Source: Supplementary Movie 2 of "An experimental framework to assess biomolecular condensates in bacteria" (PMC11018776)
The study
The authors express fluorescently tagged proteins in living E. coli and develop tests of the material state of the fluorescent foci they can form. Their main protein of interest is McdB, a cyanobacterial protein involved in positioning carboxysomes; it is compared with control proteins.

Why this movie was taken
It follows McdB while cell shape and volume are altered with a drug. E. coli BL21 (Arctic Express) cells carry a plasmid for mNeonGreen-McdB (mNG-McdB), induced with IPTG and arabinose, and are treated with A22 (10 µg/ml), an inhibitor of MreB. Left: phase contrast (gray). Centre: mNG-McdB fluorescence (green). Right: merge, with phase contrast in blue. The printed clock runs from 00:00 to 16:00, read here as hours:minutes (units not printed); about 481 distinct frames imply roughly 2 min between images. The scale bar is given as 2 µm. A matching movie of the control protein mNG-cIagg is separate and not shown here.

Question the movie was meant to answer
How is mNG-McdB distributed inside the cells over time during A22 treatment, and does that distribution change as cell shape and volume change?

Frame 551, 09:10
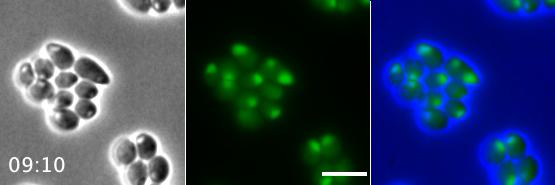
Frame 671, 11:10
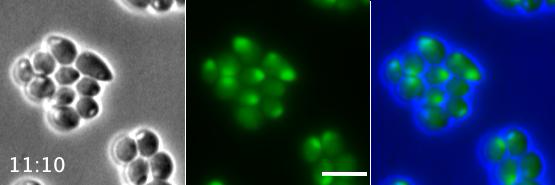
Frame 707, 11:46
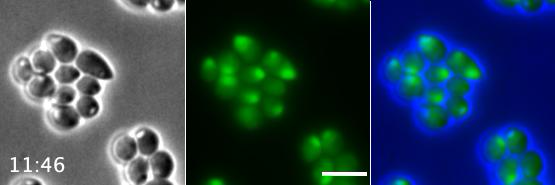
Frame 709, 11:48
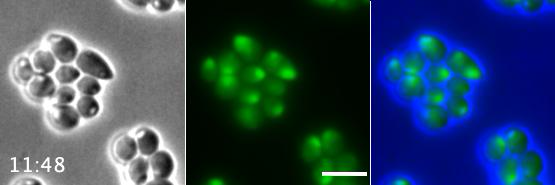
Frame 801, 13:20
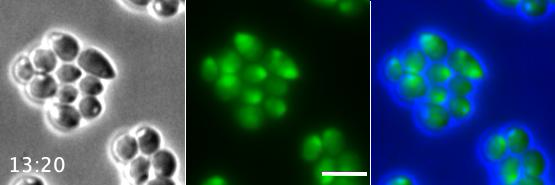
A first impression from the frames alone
A compact phase-pale body outlasts the compact McdB focus in the same cell. Seen: the lower-right cell holds a small, sharp pale spot near its outer edge. The spot is still compact at 15:22-16:00, when mNG-McdB has gone from a compact focus to nearly filling the cell. The bottom cell also keeps a pale edge long after its focus is lost. Inference: if the pale spot is the dense body that first held the McdB, that body has not dissolved, and the spread fluorescence is mostly added or released soluble protein. Alternatively, the spot is a host inclusion or immature, non-fluorescent protein, or a lens effect at the edge of a thick cell. These readings have opposite consequences for the material state, and the fluorescence alone cannot separate them.

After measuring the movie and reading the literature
Pale cell body persists while McdB glow spreads
In one drug-rounded bacterium a small pale body stays compact to the end of the film where the original protein spot weakens but does not vanish, while glow builds up in the rest of the cell; a referee of the source paper had already made the central point.

A condensate that dissolves should lose both its fluorescence and its optical density. The reader noticed a cell in which the two seem to part.

Limits first. No z-stack, dry-mass measurement, aggregate marker or A22 control without a focus-forming protein exists here, so what the body is remains untested. The clear case is 1 of 10 focus sites; 5 of 10 foci lie on dark phase, and of 5 pale sites at 8:00 four are still pale at the end, three of them against the edge halo. The comparison cell goes against the claim: its pale spot merges with the halo as its focus is lost.

In the lower-right cell the pale body is real. It is faint at about 6:40, strengthens until about 11:40 and remains, with a constant width near 4 pixels, within 1-3 pixels of the McdB maximum. The focus is weakened, not gone: excess over the mirror position falls from 95 at 8:00 to about 40 by 13:20 and holds, while bulk rises from 52 to 121. Whole-cell signal about doubles, and I estimate that protein released from the focus makes up about one sixth of the gain. The reader's inference, that the spread signal is mostly added protein around an undissolved body, is favoured for this cell but not proven. Bulk alone cannot explain the fall in a modelled condensation coefficient.

Across 8 usable sites, contrast against the mirror fell in all 8 and excess in 7; six kept about 70% or more of their excess. Much of the visible 'dissolution' in this colony is therefore rising background, with neighbour glow uncorrected.

In the other two movies, large cIagg aggregates under A22 and some large McdB foci without A22 are pale, but many foci are not. Pale appearance does not separate liquid from solid. Neither movie tests persistence during weakening.

The source text says the foci dissolved, and Supplementary Fig. 1c,d plots this colony; Fig. 4 shows other experiments. The peer review file holds the essential point: a referee noted phase-bright foci co-localised with fluorescence in the last frame and rising intensity, and the authors conceded incomplete dissolution in some cells. PdhS-mCherry offers a precedent for refractile, persistent foci. The time course and the count are additions; the finding is essentially in the source record.

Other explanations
1. Host inclusion, misfolded-protein body or maturing inclusion body co-located with McdB: about 20%. For: phase contrast grows while fluorescent excess falls; refractile bodies appear in late PdhS-mCherry foci; half the McdB foci are not pale. Against: no aggregate marker; thickness or focus change could raise contrast.
2. Optical effect in a thick sphere (lens, halo): about 15% for this spot. For: contrast grows as the cell rounds and the halo strengthens; 3 of the 4 late pale sites adjoin the halo; it fits the bottom cell's late pale edge. Against: compact, surrounded by dark cytoplasm, fixed width, travels with the focus. A corner cell with a bright focus on a pale body at 801 and 957 argues against global defocus, not against a lens effect.
3. Membrane pocket or vacuole caused by A22: about 5%. Against: McdB signal is enriched there. Sign of phase contrast cannot be read as mass.
4. Added soluble protein merely hides an unchanged focus: rejected as the full account here, because the excess falls from 95 to about 40; closer to true for the 6 of 8 sites keeping about 70% or more.

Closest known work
Nearest: PMC11018776 (opened, with its peer review file). Same movie; the referee reports the persistent, co-localised phase-bright foci. Left as new: a per-cell time course separating focus excess from bulk, and the count that half the foci are not pale.
PMC2957392 (opened, passages): PdhS-mCherry in E. coli forms polar foci without refractile bodies that vanish in rich medium, and later foci with refractile bodies that persist. Same: refractility marking persistent fluorescent bodies. Differs: other protein, DIC, stationary phase, no A22.
PMC10554743 (opened, passages): McdB condensates and solubility mutants in E. coli; passages read do not address pale bodies or A22.
PMC10128139 (opened, passages): early inclusion body formation by electron and super-resolution microscopy; no live dissolution in passages read.
PMC12528386 (opened, passages): A22 widening and the periplasm; no intracellular pale body in passages read.

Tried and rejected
First cell mask captured background; its 'bulk' and 'area' columns in a check are discarded. Free-width Gaussian fits hit the width bound (11.8 px), so focus volume fractions in a check are discarded and the mirror measure used. Pre-441 phase tracking was pulled by the halo. A check outlines at 401-521 include a spur into the cell above. A check outlines clipped several cells, so its pale-body count is not used. In a check the upper site of the long right-hand cell has a mirror falling on that cell's other focus, and I placed the 957 coordinate of the middle-right cell (r3) in a neighbour, so both are excluded (8 of 10 usable). In a check the lower-right phase value (81-91) comes from an off-centre box at the fluorescence peak; a check gives the spot itself.
Against the reading: the fraction of foci with positive phase signal is 0.46-0.70 in Movie 3 and 0.08-0.31 in Movie 1 (random colony pixels 0.01-0.10), so many foci are not pale; the lower-left focus gained excess. The colony-wide band-pass measure looked stable, but a cell with no focus gives about 20 on it, so it is not used as proof of persistence.

